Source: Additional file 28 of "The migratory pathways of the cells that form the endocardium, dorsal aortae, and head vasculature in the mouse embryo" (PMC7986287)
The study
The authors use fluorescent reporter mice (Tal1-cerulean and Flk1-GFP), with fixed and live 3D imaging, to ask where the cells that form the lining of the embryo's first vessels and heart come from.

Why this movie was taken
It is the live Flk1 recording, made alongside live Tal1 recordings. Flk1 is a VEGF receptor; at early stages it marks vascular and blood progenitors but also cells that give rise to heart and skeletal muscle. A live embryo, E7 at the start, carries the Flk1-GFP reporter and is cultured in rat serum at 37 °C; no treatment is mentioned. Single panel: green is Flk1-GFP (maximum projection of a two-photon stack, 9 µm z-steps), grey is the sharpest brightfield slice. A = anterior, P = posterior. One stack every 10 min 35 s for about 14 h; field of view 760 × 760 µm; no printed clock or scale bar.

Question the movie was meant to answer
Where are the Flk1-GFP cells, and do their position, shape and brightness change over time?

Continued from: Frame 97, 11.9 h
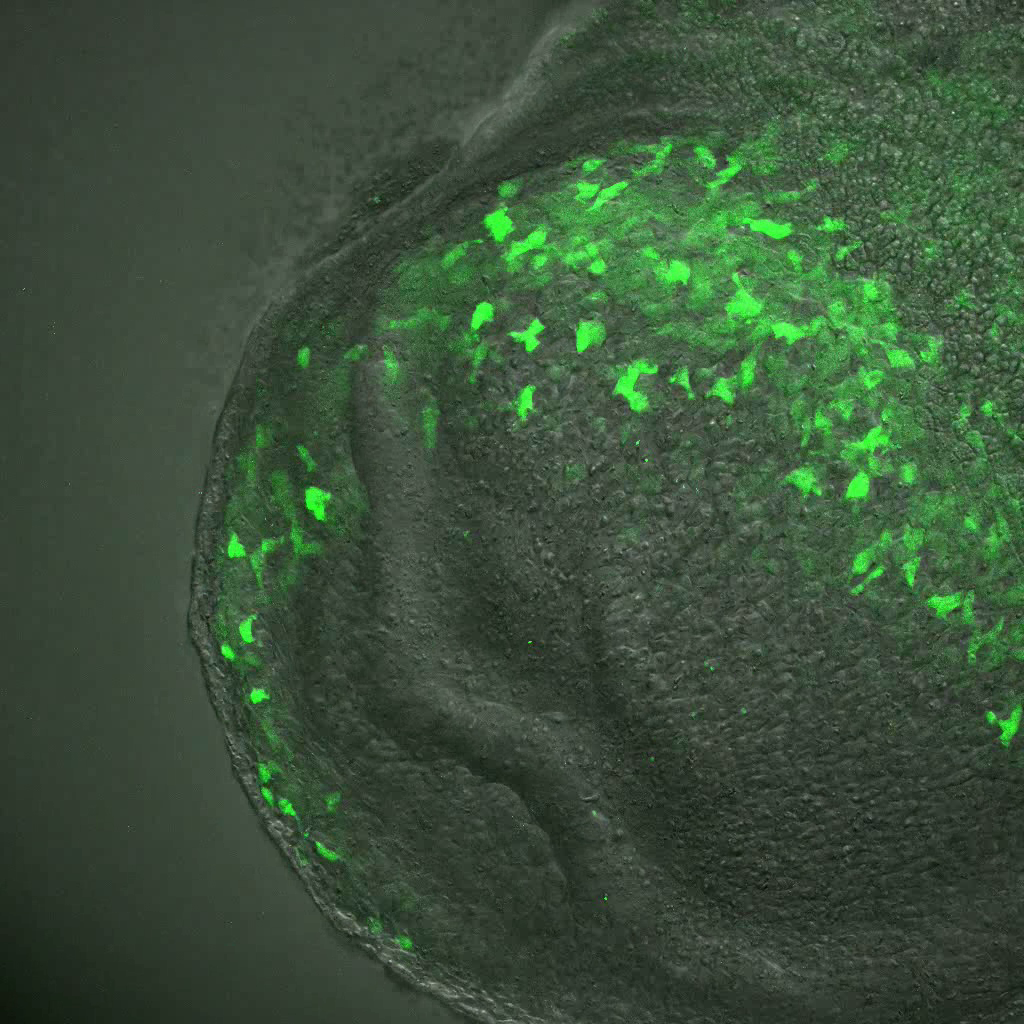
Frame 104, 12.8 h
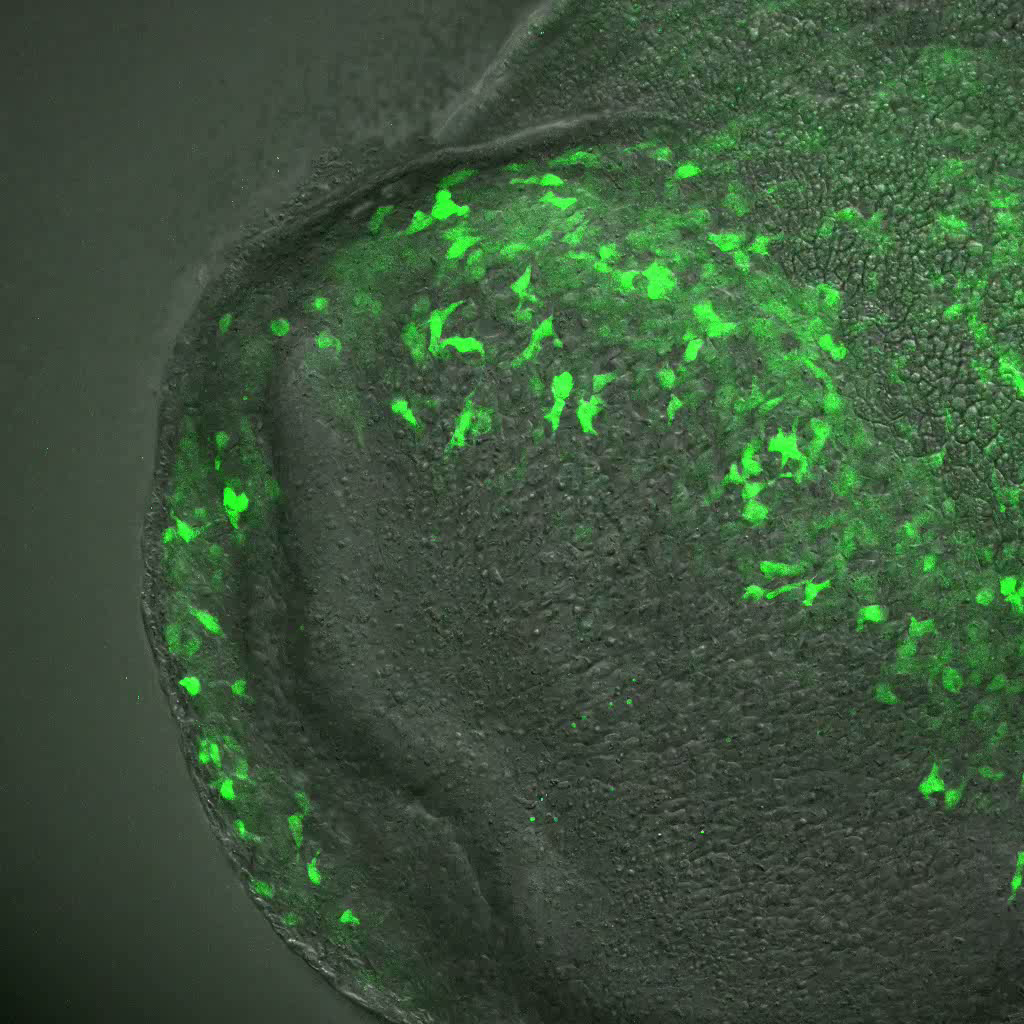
Flk1-positive cells in the proximal domain keep remodelling their contacts, but most of their late anterior travel is passive. Until 12.6 h margin cells shift less than about 10 µm, while the anterior wall moves outward by 15-25 µm. By 12.8 h everything moves anteriorly within a single imaging interval and by graded amounts: wall cells under 20 µm, margin cells 30-35 µm, the posterior cluster about 40 µm and the farthest posterior cells about 50 µm. That is 3-5 µm/min for most cells, against roughly 0.4-1.2 µm/min for crawling mouse mesoderm (PMC6450669, PMC3704669), so the embryo probably rolled or changed shape. The extra positive cells at the posterior and extra-embryonic edges were therefore probably carried into view, not newly induced.

Before this jump, margin cells sent out thin distal processes at 12.4 h, then became compact or elongated side by side. Posterior cells linked around small gaps from 12.4 h, and the cluster persists at 12.8 h; this could be early endothelial assembly, but no lumen or continuous vessel is shown.

Anterior-wall cells elongate along the wall, then appear as a broader, multi-row population whose number hardly changes in the final step, so a new viewing angle is likelier than spreading or reporter gain. Scattered round cells and a sparse stretch still separate the two populations.

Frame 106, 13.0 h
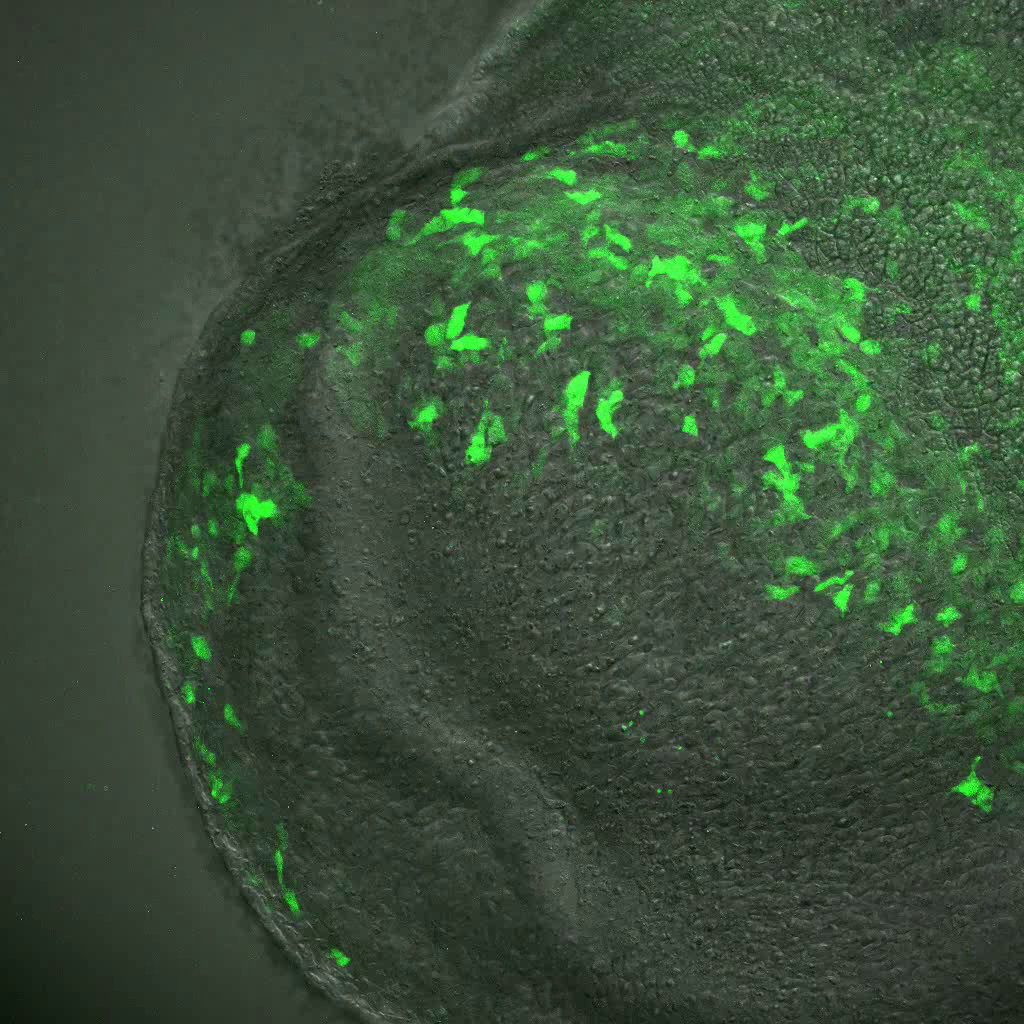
The embryo partly reverses the roll or shape change of 12.8 h, carrying its Flk1-positive mesoderm back posteriorly. Margin cells shift about 10-17 µm, the posterior cluster about 25 µm and the farthest posterior cells about 30 µm. The cavity border also moves about 30 µm, although the anterior outline hardly does. Such a graded, shared shift within one interval is too fast for typical mesoderm migration. Wall cells toward the distal end move the other way and narrow from several rows to a sparse file near the surface. This supports a viewing-angle effect over spreading or reporter gain in my 12.8 h note.

Contacts still remodel locally. In the posterior cluster, the star-shaped cell gives way to a smooth rod touching a neighbour, while the cells linked around small gaps condense into a short column. The gaps therefore look transient, as earlier ones did. The two elongated margin cells keep their side-by-side arrangement, with no connected vessel.

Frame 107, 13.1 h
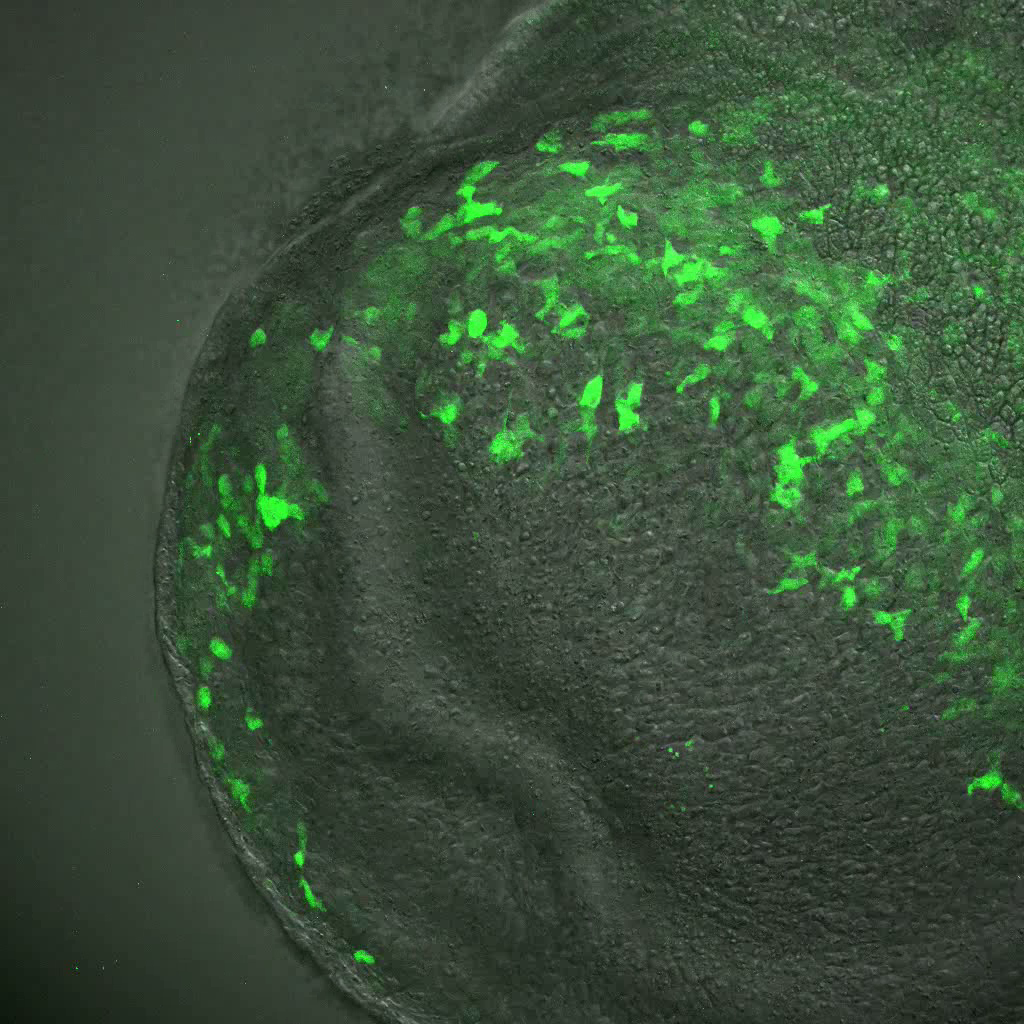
Flk1-positive cells are linking locally while the embryo continues to drift posteriorly. In the posterior cluster, the smooth rod now meets a neighbour at its proximal end and nearly joins the short column through a thin bridge, making an angled chain roughly 100 µm long. Its cells move only a few micrometres, so the new contacts probably reflect protrusion and adhesion. This resembles early endothelial cord assembly, but cells overlapping in depth could look joined, and no lumen is shown.

At the anterior margin, one elongated cell rounds into a smooth oval, perhaps before mitosis, while its neighbour becomes lobed. The side-by-side pair persists: one cell trails a faint distal process and the other becomes two-lobed. A nearby cell rounds up but keeps a thin proximal filament.

The anterior wall, its positive cells and the cavity border shift together by about 12-17 µm, so this is not migration. More wall cells reappear in several rows, again favouring changing exposure over sudden reporter activation.

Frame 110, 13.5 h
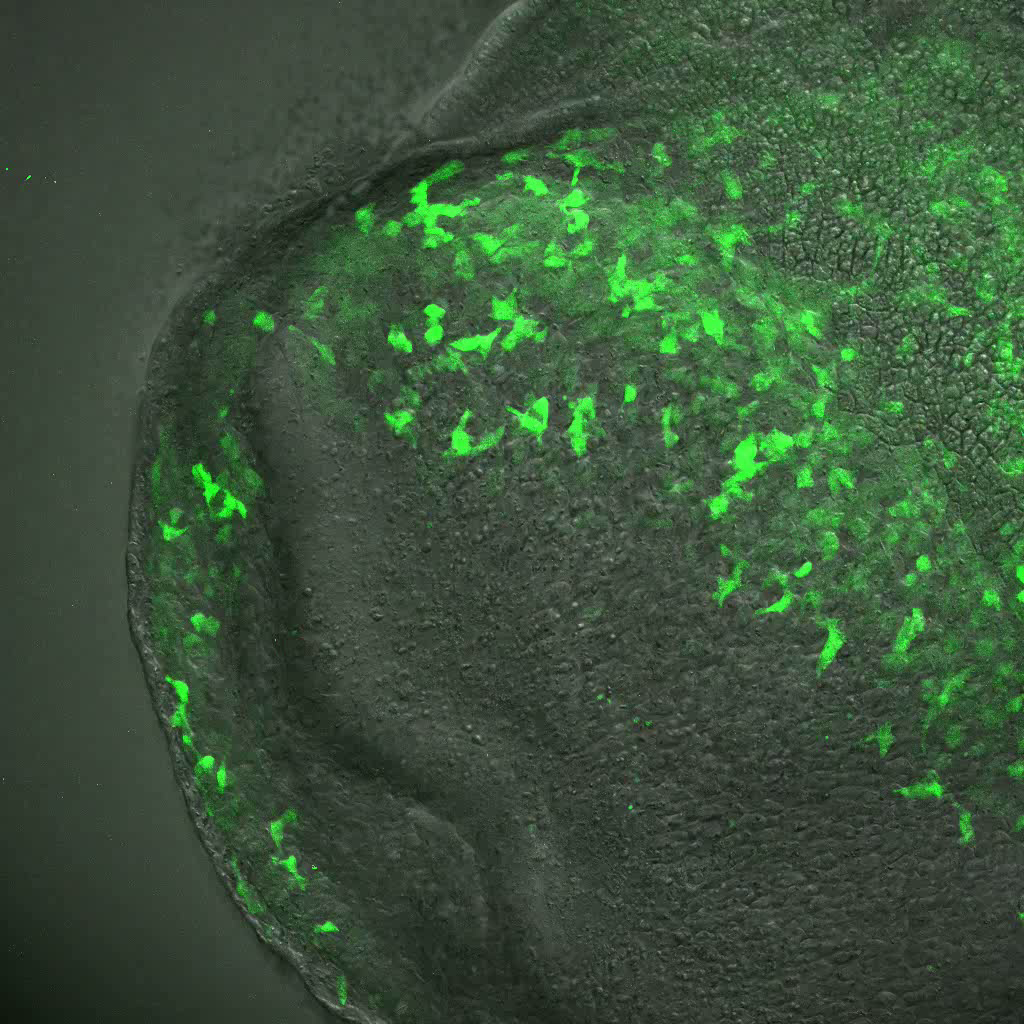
Rapid rolling or shape change again carries the Flk1-positive mesoderm anteriorly, while one anterior-margin cell probably divides. The smooth oval cell flagged at 13.1 h is still single at 13.4 h, but two small round bodies touch in its place, one proximal to the other, at 13.5 h. This strengthens the mitosis reading, although a neighbour could have moved in. Its lobed neighbour lengthens into a spindle reaching toward the next cells, and a compact distal margin cell now meets a dimmer, arm-like profile, probably a neighbour rather than a branch of its own.

The posterior chain persists but shortens to about 70-80 µm as its rod and column align obliquely. Its persistence favours real adhesion, perhaps early endothelial cord assembly, without showing a lumen.

Most travel occurs after 13.4 h: margin cells and the cavity border move about 40-50 µm, the outer anterior wall only about 20 µm. This uneven shift is too fast for typical migration. Newly visible posterior and extra-embryonic cells, and the thinned cluster in the anterior wall, therefore probably reflect changed exposure rather than reporter switching.

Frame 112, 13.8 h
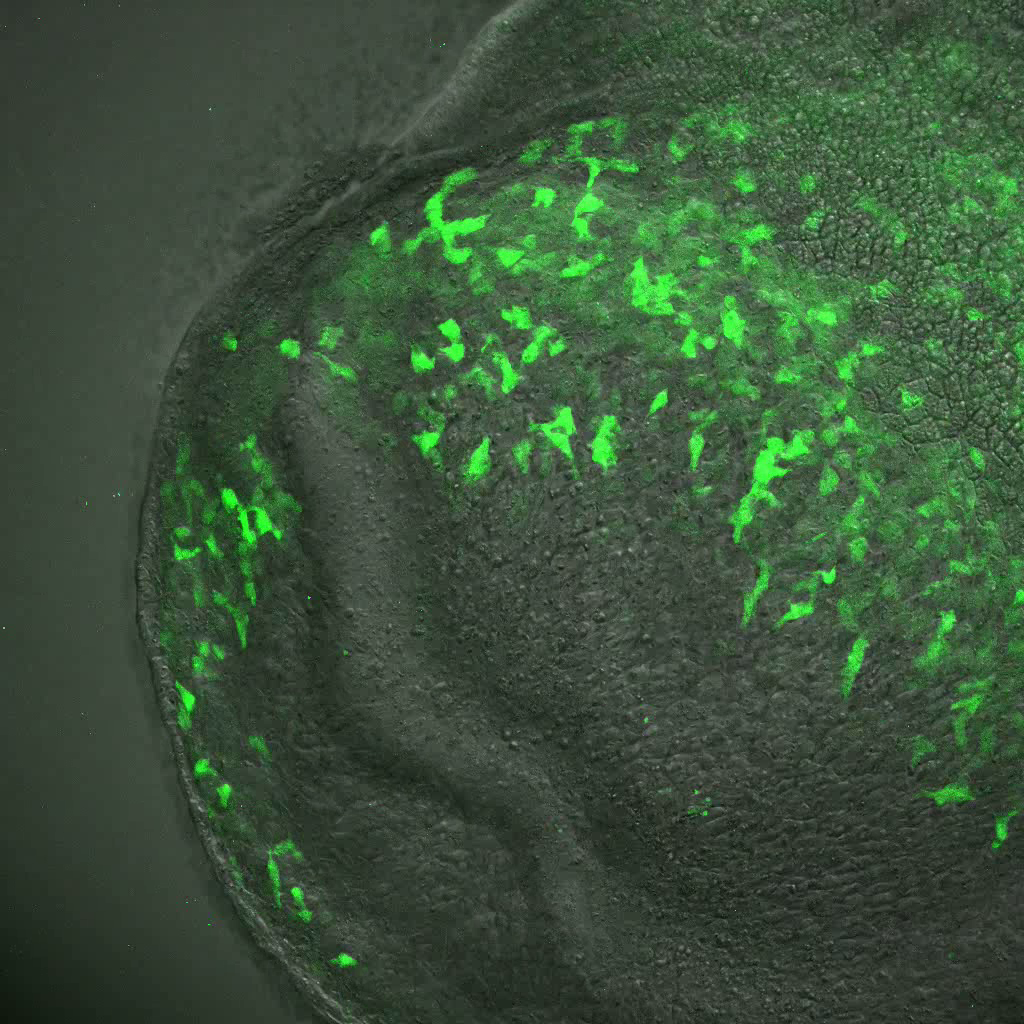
The embryo rolls back posteriorly, reversing part of the 13.5 h movement, while its Flk1-positive cells keep reshaping. Margin cells and the posterior chain shift roughly 15-25 µm and the cavity border about 30 µm or more, but the outer anterior wall only about 8-15 µm. Wall cells again appear in several rows, so changed exposure is likelier than migration or sudden reporter activation.

The probable daughters remain adjacent and become angular, as respreading cells would, supporting division. Their spindle-shaped neighbour turns from lying along the fold to pointing distally. At the distal margin a compact bright cell now stands apart from a dimmer one.

The posterior chain lengthens to about 85 µm and gains a distal tip, consistent with an adhering early endothelial cord. Near the fold, cells hold long branched contacts. No lumen or continuous vessel is shown, and the distal territory remains largely negative.

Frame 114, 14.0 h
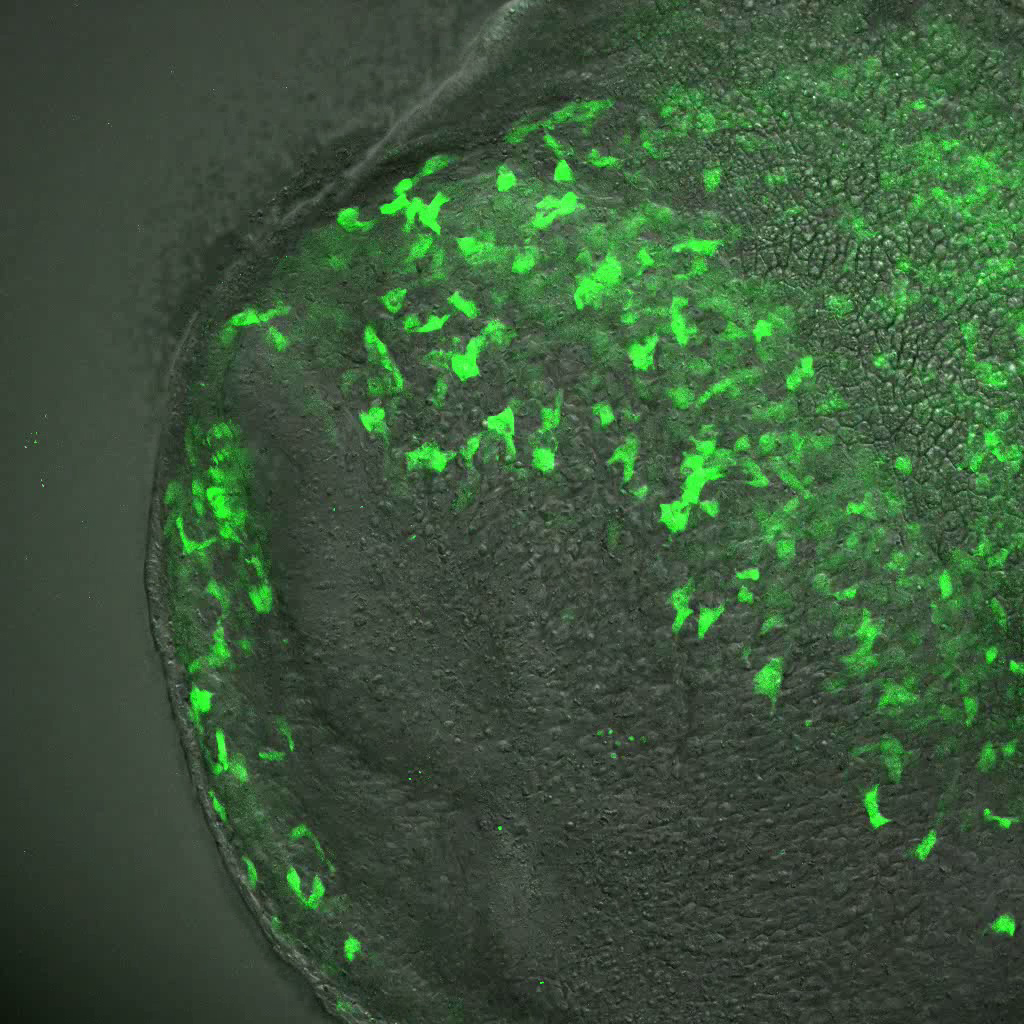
The embryo rolls or changes shape abruptly again, after hardly moving until 13.9 h, and carries its Flk1-positive mesoderm anteriorly. Cells near the fold shift about 30 µm, margin cells 45 µm and posterior cells 55-60 µm. The outer anterior wall barely moves, and its distal cells go slightly the other way. Such a graded shift within one interval is not migration, and the denser wall cluster and new posterior and extra-embryonic cells are probably changed exposure.

The probable daughters flatten and move apart to roughly 30 µm, further supporting division. Another margin cell swings from pointing distally to lying along the margin, while two cells near the daughters join into one longer profile. The posterior chain survives this third displacement, favouring true adhesion, but loses its distal tip and shortens to about 65 µm. Long contacts at the fold compact or break up, partly perhaps by foreshortening.

After 14 h, Flk1-positive cells form separate proximal-posterior and anterior-wall populations with changeable contacts, but no demonstrable vessel.

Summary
Flk1-GFP marks mesoderm that includes blood, vessel, heart and muscle precursors. In other studies, this mesoderm leaves the primitive streak and spreads between epiblast and endoderm, and VEGF signalling through Flk1 supports its vascular and blood lineages. At 0 h, positive cells already crowd the proximal-posterior embryo and extend into extra-embryonic tissue, with weaker anterior signal and a band over the cavity. The whole field dims by about a fifth in the first hour, medium included; the band fades further and is nearly gone by 3 h, perhaps through rotation. The embryo enlarges greatly, and growth, drift and rolling account for most cell displacement. From about 6.8 h, bright cells near the embryonic/extra-embryonic fold elongate and change contacts. Along the anterior wall, no separate positive cells are resolved at 8.2 h, about 3 at 9.4 h, 12 at 10.5 h and more than 20 by 11.9 h. The crowded proximal domain meanwhile opens into scattered, angular, bright cells over dimmer mesoderm. One leading cell possibly divides at 6.6-7.2 h and a margin cell probably does at 13.5 h; a posterior chain persists from 13.1 to 14.0 h. No lumen or continuous vessel is demonstrated, and the visible distal territory stays largely negative.

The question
The movie answers partly. Position is clear at the regional level: Flk1-GFP cells occupy the proximal-posterior and extra-embryonic regions at 0 and 5.6 h, then also a distinct anterior-wall population from 9.0 to 14.0 h. Shape changes clearly: crowded cells give way to separated elongated, branched and angular ones by 12.8 h. Brightness changes most convincingly in wall cells between 9.4 and 11.9 h, while the medium stays nearly constant; depth, viewing angle and a display ceiling reached by the brightest cells prevent firm measurement of reporter expression. Most displacement is passive, notably the rolling at 12.8, 13.5 and 14.0 h, but a leading margin cell outruns the surrounding tissue by about 20 µm between 10.5 and 11.3 h, so some cells probably migrate. Flk1 alone cannot show whether cells become endothelium, heart or muscle.

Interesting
1. *Anterior-wall cells brighten largely in place.* Between 9.4 and 11.9 h the chain strengthens and gains members along its length with little sliding. Resident precursors may raise Flk1, rather than arriving already bright. Confidence is moderate to low, since rolling could expose them. Photoconverting mesoderm before 9 h, with a ubiquitous nuclear label for 3D tracking, would separate arrival from activation.

2. *Bright cells increasingly stand out within dim mesoderm.* The brightest twentieth of the positive area rises from about twice the median signal at 1-2 h to 3.7 times at 13.4 h. This could reflect selection of endothelial precursors: in mouse, Etv2 is on in only a subset of Flk1-positive cells and depends on Flk1 (PMC3501484). The pattern is fairly secure, its meaning speculative. Combined Flk1, Etv2 and Tal1 imaging with lineage tracing would test it.

3. *Margin cells leave the crowded domain, and one chain survives repeated displacement.* In the study's fixed E7.5 Flk1-GFP embryo, similar sparse cells are labelled as endothelial cells leaving the yolk sac, so these may be the same population. Confidence is moderate for migration of individual cells and chain persistence, low for cord identity. Tracking against a tissue label, VE-cadherin staining and VEGF-receptor inhibition would test this.

